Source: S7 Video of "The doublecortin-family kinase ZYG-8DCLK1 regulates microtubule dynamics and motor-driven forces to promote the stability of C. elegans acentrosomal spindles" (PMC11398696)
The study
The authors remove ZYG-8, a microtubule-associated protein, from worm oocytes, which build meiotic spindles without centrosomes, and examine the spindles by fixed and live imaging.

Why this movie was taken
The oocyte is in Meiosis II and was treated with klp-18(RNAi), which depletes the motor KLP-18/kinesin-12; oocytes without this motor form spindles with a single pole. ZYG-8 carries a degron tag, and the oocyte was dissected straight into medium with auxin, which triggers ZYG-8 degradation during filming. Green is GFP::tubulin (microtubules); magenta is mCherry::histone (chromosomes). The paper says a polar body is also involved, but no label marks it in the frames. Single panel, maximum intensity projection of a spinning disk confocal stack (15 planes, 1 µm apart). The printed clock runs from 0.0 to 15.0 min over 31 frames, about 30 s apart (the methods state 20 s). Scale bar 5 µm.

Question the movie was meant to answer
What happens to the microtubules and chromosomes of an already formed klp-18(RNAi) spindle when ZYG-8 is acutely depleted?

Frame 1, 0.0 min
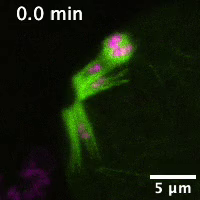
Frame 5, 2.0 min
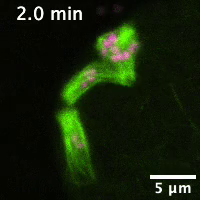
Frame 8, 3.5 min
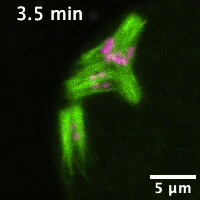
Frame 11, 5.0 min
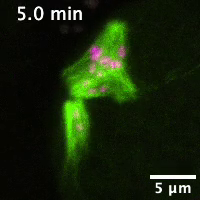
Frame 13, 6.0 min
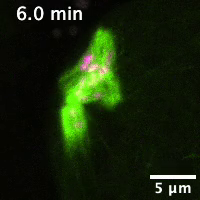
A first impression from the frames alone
A spindle expected to have one pole opens into a multi-armed array without KLP-18. Seen: the compact body opens into two long arms almost in line, plus a shorter side arm. Its two main ends move from about 6.5 to nearly 10 µm apart between 2.0 and 3.5 min, with chromosomes in a curved band between them. Known: klp-18(RNAi) removes the main outward sorting motor, so microtubules should stay arranged around one pole. Inference: losing ZYG-8 may release another outward slider, such as kinesin-5/BMK-1. Alternatively, a bipolar or multipolar array was already present and tipped from end-on to side view. The chromatin spreads at the same time as the arms lengthen, which either explanation would give.

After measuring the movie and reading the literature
Worm egg spindle opens; paper already reports it
In one worm egg lacking one motor, a round knot of microtubules and chromosomes opens into a three-armed figure within about two minutes; the paper already reports this as a single-poled spindle merging with polar-body material to become multi-poled, and the flat movie cannot say how much is true lengthening and how much is the structure turning side-on.

What this movie cannot test comes first: it is one flat projection of one oocyte, without a pole marker, membrane label or marked microtubules. True pole distance, sliding and the identity of the round body stay untested here.

Worm oocytes build meiotic spindles without centrosomes. Kinesin-12/KLP-18 normally pushes microtubule minus ends apart; without it the spindle has one pole. The first reader noticed that in this KLP-18-depleted oocyte, while ZYG-8 is being destroyed, a compact body opens into two long arms and a side arm.

The opening is real. Tip distance is 4.9 µm at 1.5 min, 6.6 at 2.0, 9.6 at 3.5 and peaks at 10.0 at 4.0 min, then shortens. No splice or saturation problem affects these frames. One detail is wrong: chromatin widens from 2.5 to 3.8 µm before most of the arm lengthening, then keeps its width.

The three-armed form appears in 0 of 5 other movies opened; only one of those is the same condition, and it reorganises through a ball. The three klp-18(RNAi) controls, without auxin or lacking BMK-1, do not open.

How much is lengthening and how much is turning? For turning: a bright tubulin focus sits in a C-shaped chromosome cup and seems to become the upper tip, and the projected rate, 2.3 µm/min, is about twice the early 1.1 µm/min of one ZYG-8-depleted bipolar spindle, which is a weak yardstick. Against: if a rigid array simply turned, its chromosome plate should narrow along the arm axis. It goes 2.7, 3.4, 2.8 µm, and the side arm fuses. Pure turning is therefore unlikely; I infer reorganisation with some turning. The movie also starts with separate bundles and a chromosome-rich round body, so it does not show one pole simply dividing.

The source paper already reports the event. The S7 legend says the monopolar spindle reorganises, incorporates the polar body, becomes multipolar and finally bipolar: 12/12 reorganised, 3/12 took in the polar body. Figure 5C prints this oocyte. Figures 5B and 6 count poles in fixed cells: 47/60 lost the monopole, while bmk-1 oocytes kept it. That is the first reader's proposed cause and test, already done, though in other oocytes. BMK-1's hidden outward force was described earlier after dynein loss, and S4 Fig shows ZYG-8 acts in other ways too.

What remains is a measurement and a caution about one example. Remeasuring the original z-stack would settle it. Interest is low.

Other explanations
(a) Mainly true outward sliding by BMK-1, about 27%. For: chromatin along the axis is not compressed; bmk-1 controls do not open (2 of 2 movies; 98 fixed); ASPM-1 at outward ends in fixed cells. Against: rate about twice S2; tips emerge from around a chromatin cup; sliding not measured in this oocyte. BMK-1 is also not the only route: with KLP-18 present, ZYG-8 loss still lengthens bmk-1 spindles (S4 Fig, n=27 and 37). (b) Mainly rigid turning of an already bipolar or multipolar array, about 10%. For: a 10 µm array appearing 4.9 µm long needs about 61 degrees of tilt and 8.7 µm of depth, which fits the 15-plane stack; frame 1 already has separate bundles and not one round aster. Against: a flat plate should narrow along the axis and does not; arms fuse. (c) Ordinary klp-18(RNAi) variability, about 2%: 1 of 1 control movie opened, the paper's n=5, and n=53 fixed argue against. (d) Artefact of splice or saturation, about 1%; drift moves both tips together and cannot change their distance.

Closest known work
Nearest: PMC11398696 (source, opened): same movie, same conclusion, same BMK-1 test; left over are only the tip-distance numbers and the turning caveat from 1 oocyte. PMC10690225 (preprint of the source, opened, passages): same claim. PMC8963883 (opened, passages): dynein loss plus klp-18(RNAi) breaks the monopole and BMK-1 helps rebuild miniature bipolar spindles; differs in protein removed and in one small spindle per chromosome. PMC7571700 (opened, passages): klp-18 oocytes usually encapsulate chromosomes and extrude polar bodies; 3 of 11 oocytes of a mutant group not named in the excerpt had furrows regress and chromosomes return; no ZYG-8 loss or array fusion.

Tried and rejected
Rigid-turning test on chromatin shape: came out against pure turning, since the extent along the axis did not shrink; its share was lowered. At the 0.5 threshold the chromatin mass breaks up in some frames (4 to 6, 8), so only 0.25-0.4 was used. Tip distance in frames 1-3: rejected, the lower point jumped between bundles. Largest-extent measure in S5: rejected, the mask broke up (7.2 to 13.8 µm); frames judged by eye. The same measure finds steady growth in S2 and shrinkage in S8/S9. Drift marker from faint outside dots: failed, the search caught the spindle from frame 11 on. Integrated green as a tilt test: rejected, a maximum projection does not conserve signal. Searches for turning artefacts and polar-body reincorporation gave nothing closer.

